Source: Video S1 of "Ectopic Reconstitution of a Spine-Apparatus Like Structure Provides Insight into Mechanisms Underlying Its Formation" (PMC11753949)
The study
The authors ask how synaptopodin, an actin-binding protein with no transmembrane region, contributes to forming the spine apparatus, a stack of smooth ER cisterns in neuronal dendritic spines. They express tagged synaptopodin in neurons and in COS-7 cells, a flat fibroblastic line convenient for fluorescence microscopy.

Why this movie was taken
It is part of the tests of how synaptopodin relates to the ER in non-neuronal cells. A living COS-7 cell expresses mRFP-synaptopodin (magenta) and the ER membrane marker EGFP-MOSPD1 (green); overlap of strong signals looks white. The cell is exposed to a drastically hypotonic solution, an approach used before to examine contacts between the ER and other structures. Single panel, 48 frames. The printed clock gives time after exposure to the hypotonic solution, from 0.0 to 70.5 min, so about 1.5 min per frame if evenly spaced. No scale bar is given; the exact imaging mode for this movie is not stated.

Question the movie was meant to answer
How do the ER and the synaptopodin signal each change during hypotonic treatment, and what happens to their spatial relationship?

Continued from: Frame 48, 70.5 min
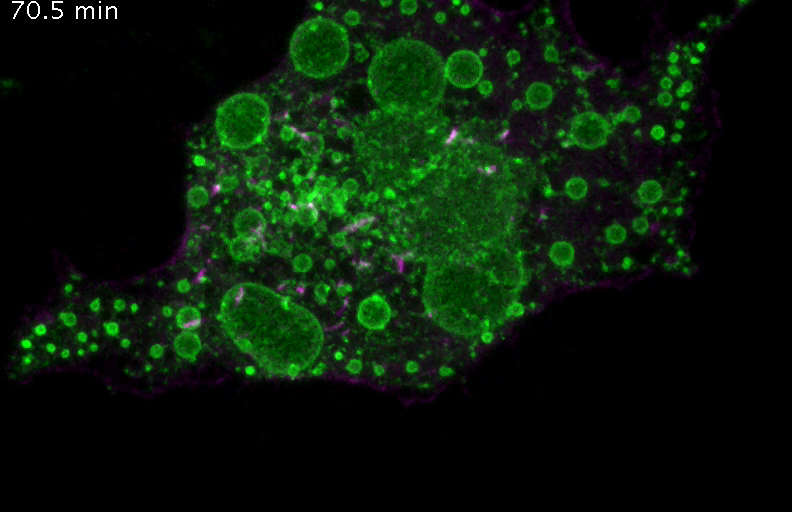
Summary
The ER is a continuous membrane whose sheets and tubules depend on curvature and osmotic balance. At 0 min it forms an intact network, with synaptopodin rods mainly in the central cytoplasm, probably on actin, since this construct overlaps F-actin in COS-7 cells (PMC9586327). Water entry coarsens the network by 3 min and beads its tubules at 6 min. By 9 min the ER has become MOSPD1-rimmed vesicles, probably large where sheets supplied membrane and small where tubules did, as other work on swollen ER supports (PMC11069511); threads still join many. Sacs slacken mainly between 10.5 and 16.5 min, probably as luminal pressure falls, then stay scalloped with little further change until 39 min. A one-frame change of the thick centre at 37.5 min is probably a change of height, not remodelling. Between 39 and 40.5 min a second swelling begins abruptly, most far-margin vesicles are smooth and round by 48 min, and large sacs keep rounding until 70.5 min. The most prominent synaptopodin rods keep their positions throughout, several at the same membranes through both swellings. Fewer assemblies are detected late, and lasting ones dim, which focus, bleaching or partial loss could explain.

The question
Partly answered. The ER changes from a network to vesicles (0, 9 min), slackens (16.5–39 min) and swells again (40.5–70.5 min). Synaptopodin shows no comparable transformation: its main rods persist and do not spread around the vesicles. MOSPD1 signal at synaptopodin assemblies exceeds that at nearby displaced positions in every frame, by about 1.2-fold at 0 min, 1.6-fold at 9 min, 1.3-fold at 34.5 min and 1.7-fold at 48 min, so overlap becomes more selective when the ER opens into vesicles. The bar beside the vesicle near the thin extension is the clearest case (9, 48, 70.5 min). Their relationship thus resolves from crowded overlap into local contacts, favouring tethering. Exceptions remain: many vesicles lack rods, one rod beyond the nuclei often has little adjacent MOSPD1, a few bars in the lower centre mostly show no local enrichment, and the centre stays crowded. The movie cannot identify the molecular link or exclude prolonged proximity, and has no control structure for comparison.

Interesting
1. The ER swells twice. Thin far-margin vesicles turn irregular by 16.5 min and round up from 40.5 min, so focus alone is unlikely. The second swelling follows a single displacement of the whole cell between 37.5 and 39 min, as if the dish had been handled. The first relaxation could reflect volume recovery or leakage, and the second swelling a renewed hypotonic solution. Confidence in the two phases is high; in the cause, low. Test with recorded perfusion, z-stacks, cell-volume measurement and volume-regulated anion channel inhibition.

2. Synaptopodin assemblies may be anchored independently of ER shape. Rods hold position while membranes deform, and one stays put as the end of the long sac retracts toward it, which could mean actin or adhesions anchor them and they in turn pin the ER. Confidence in positional stability is moderate to high; in pinning, low. Test with FRAP, actin and adhesion markers, and latrunculin before swelling.

3. Vesicles may differ in continuity. Threads join some, while outermost vesicles in the extension stay round as others slacken, suggesting sealed compartments. In other cells put in water, luminal ER protein stopped diffusing between ER units after about 5 min, and mobility returned in normal medium (PMC6733880). Confidence for this cell is low to moderate. Test by photobleaching or photoactivating a luminal ER marker, with correlative electron microscopy.

